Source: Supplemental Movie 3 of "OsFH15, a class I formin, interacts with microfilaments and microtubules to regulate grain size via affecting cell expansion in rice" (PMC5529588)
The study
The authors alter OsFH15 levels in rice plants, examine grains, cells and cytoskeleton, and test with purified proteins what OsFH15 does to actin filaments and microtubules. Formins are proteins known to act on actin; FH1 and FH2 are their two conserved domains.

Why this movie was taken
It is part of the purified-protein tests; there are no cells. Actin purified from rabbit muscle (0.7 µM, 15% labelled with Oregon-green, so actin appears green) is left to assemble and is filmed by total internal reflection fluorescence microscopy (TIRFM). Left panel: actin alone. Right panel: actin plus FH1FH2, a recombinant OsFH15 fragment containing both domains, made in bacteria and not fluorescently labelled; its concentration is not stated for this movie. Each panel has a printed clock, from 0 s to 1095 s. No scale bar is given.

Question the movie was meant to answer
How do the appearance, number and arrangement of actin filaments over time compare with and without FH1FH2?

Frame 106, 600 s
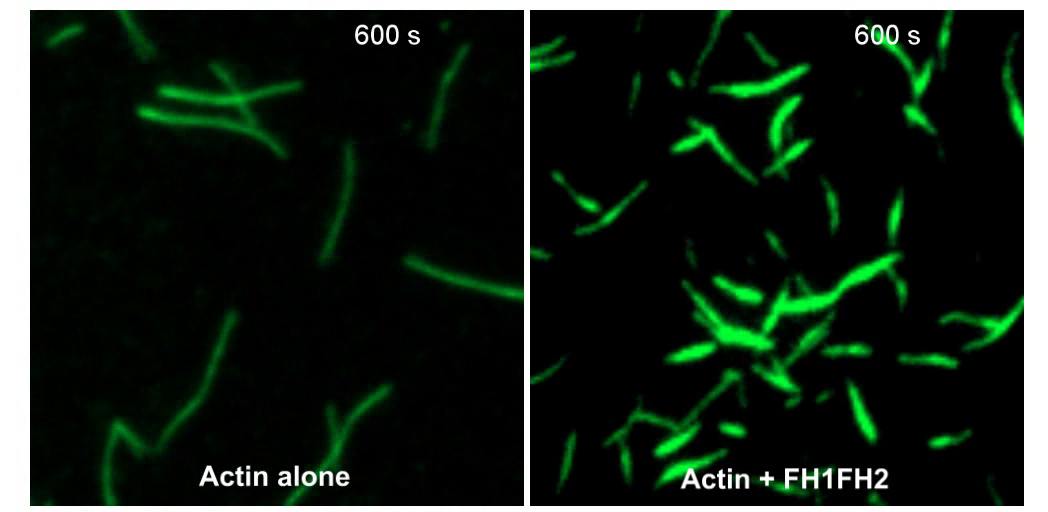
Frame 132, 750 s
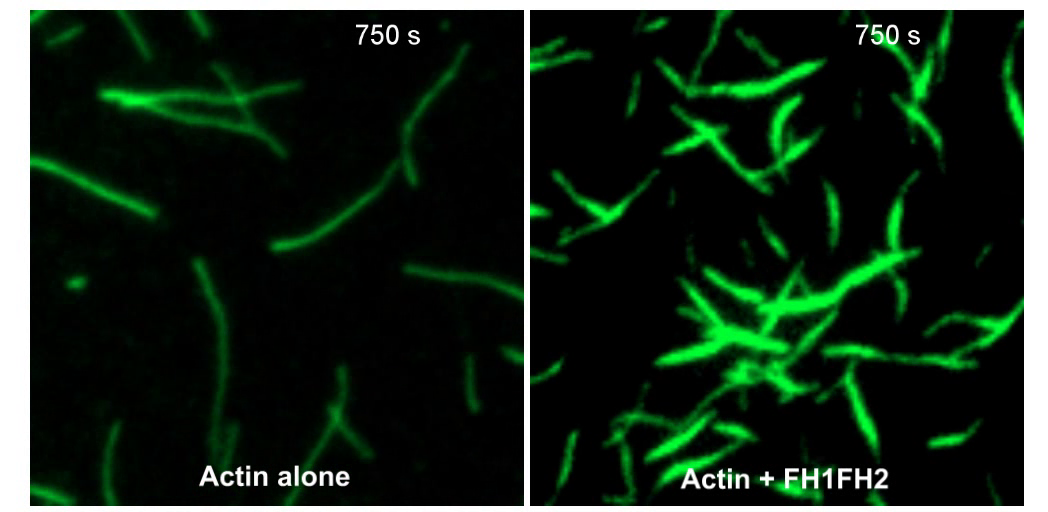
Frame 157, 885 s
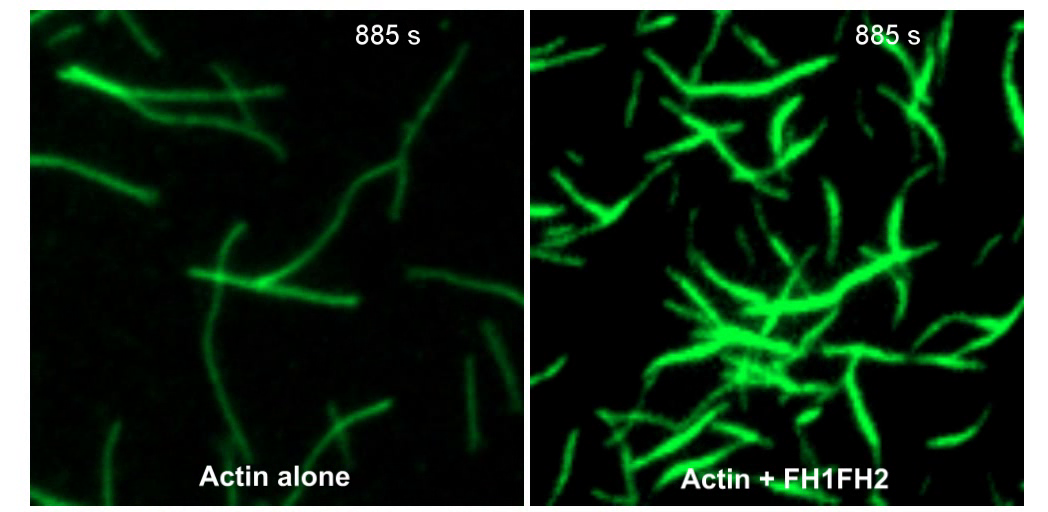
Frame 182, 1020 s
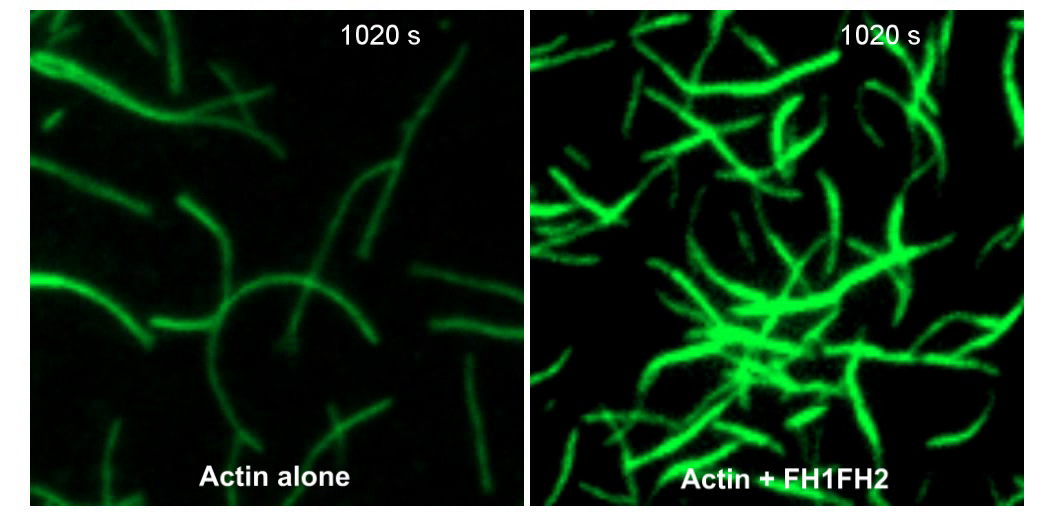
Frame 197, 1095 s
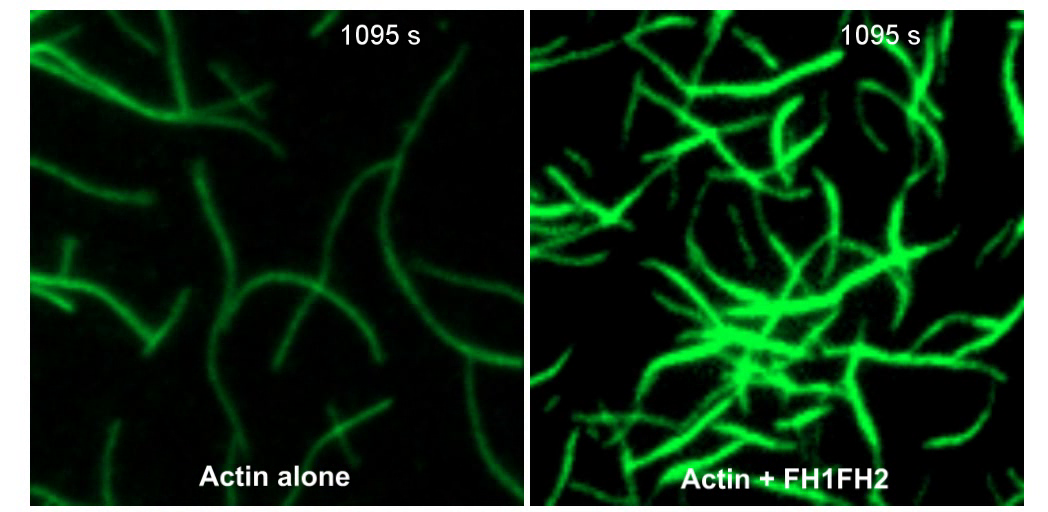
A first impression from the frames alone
Isolated dim filaments are immobile with FH1FH2, so stillness cannot come from bundling alone. Seen: several thin, dim filaments that touch no visible neighbour keep their place and shape from about 615 to 1095 s while some of them lengthen. Control filaments of single-filament appearance pivot, bend and exchange contacts over the same period. Inference: if these dim filaments are single or nearly so, bundling cannot explain why they stay still. FH1FH2 adsorbed to the glass may tether filament sides, which would also keep junctions from separating and weaken junction persistence as evidence for bundling. Their shorter length is an alternative, because short filaments bend less.

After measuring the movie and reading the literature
Formin-treated actin filaments appear stuck in place
In this one bundling movie even faint, isolated actin filaments next to the rice formin mostly stay fixed while some lengthen, so stillness there is poor evidence for bundling; whether the glass, the formin or unseen links hold them was not tested, and with 200 nM formin in the companion movies many short filaments do move.

No file available here can test the cause: the glass and FH1FH2 were not imaged, the dose is unstated, and there is no passivated or washed-out control. What can be tested is whether faint, isolated filaments really stay still.

Mostly they do. Of seven dim isolated objects tracked from 855 to 1095 s, five hold their lateral position to under 0.85 px at all three points measured; two exceed that at one point. Three of the seven stay unconnected to the end, and all three lengthen in place. Control objects of the same pixel length are displaced at about 60% of steps (28 and 21 object-steps), dim formin objects at 4-7%. These steps come from few filaments and are not matched in time. Drift is at most 0.2 px and held frames were removed.

Several results go against the first reader. One dim object appears to move in the earlier window, 615-855 s, perhaps through a neighbour, which was not checked. The seven tracked points were dark at 615 s, and four of the seven objects later join the network. Some control filaments are also fixed. Clipping and unknown gain leave it open whether dim means single.

The companion movies do not repeat the stillness at 200 nM. Rods of 15-60 px move more than actin alone. The two 200 nM panels appear to be the same recording, so this is one test. Below 15 px there is no such difference, and at 40 nM rods are as still as actin alone. Shortness is thus not sufficient for stillness, and filaments can be still without formin. The 40-200 nM trend runs against formin as glue, but says nothing certain about a higher dose.

The best reading, at about 0.6, is that actin in this one field is held along its length at or near the surface. Adsorbed formin and a stickier chamber are about equally likely; unseen links remain possible at about 0.25. Stillness and lasting junctions here should not be counted as evidence for bundling. Bundling itself has separate support from low-speed pelleting and still images.

The passages and figures opened in the source paper do not report mobility. Surface adsorption as a confounder is known: a lamellipodin study warns of it for basic actin-binding proteins, and an FHOD3L study for formin pauses. Only this instance is new. The deciding experiment is 0.2-2 uM FH1FH2 on bare and passivated glass.

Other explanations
1. Bundling or links to unseen or out-of-plane filaments hold the dim ones (about 0.25). For: 4 of 7 later join the network; clipping hides faint links; dim need not mean single. Against: 3 of 7 stay isolated for 240 s with no visible link.
2. Shortness alone (under 0.05). Against: control objects of equal pixel length in the same movie move, as do 200 nM rods of similar pixel length. Pixel sizes differ: about 47 nm/px in Movie 2 from the Fig. 4 bar; about 50 nm/px in Movie 3 is inferred only from growth. The still 40 nM rods (0.008) show other causes operate.
3. Clipping hides motion (about 0.05). Against: the same analysis finds motion in hard-clipped Movies 1/2.
4. Repeated frames or drift (under 0.03). Held frames were removed; FH1FH2 field drift is at most 0.2 px.
5. One-end anchoring by FH1FH2 on glass (about 0.05). It should allow pivoting; none was seen among the three isolated objects.

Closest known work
Nearest: PMC4543927 (Lamellipodin/VASP; opened) states that for highly basic actin-binding proteins poor coverslip functionalization gives massive nonspecific absorption to TIRF glass. Same: general cause. Differs: not a formin; filaments deliberately immobilised.
PMC12263155 (FHOD3L; opened): formin capping pauses 'could reflect nonspecific interaction with the slide surface'; bundling examined separately. Differs: end capping; NEM-myosin tethers.
PMC8706662 (OsFH3; opened): rice formin that binds, bundles and caps; passages read report no mobility or surface control.
PMC6126924 (AtFH2; opened): plant class I capping formin; passages read report none; it cites Michelot 2005/2006 on AtFH1 bundling, not opened.
PMC9816646 (mDia1 along filaments; abstract only).
LEFT AS NEW: only the instance, that in this OsFH15 movie dim isolated filaments are as still as bundles, so junction stillness here does not discriminate bundling from holding at the surface.

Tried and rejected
Pooled skeleton loss alone: insensitive below 6 px in a dense field, so objects were tracked. Birth-and-persistence of spots: lit at 1095 s 0.917 with FH1FH2 vs 0.452 control, but early spots flicker and filling inflates it. Calling dim objects single from intensity: no clear peak, gain unknown. First per-object script failed, rerun as a check. Treating the two 200 nM panels as independent: rejected. Simultaneous time- and length-matching with control: not possible, too few control objects. Earlier claim that FH1FH2 up to 200 nM never holds filaments: withdrawn, because 40 nM rods are still.

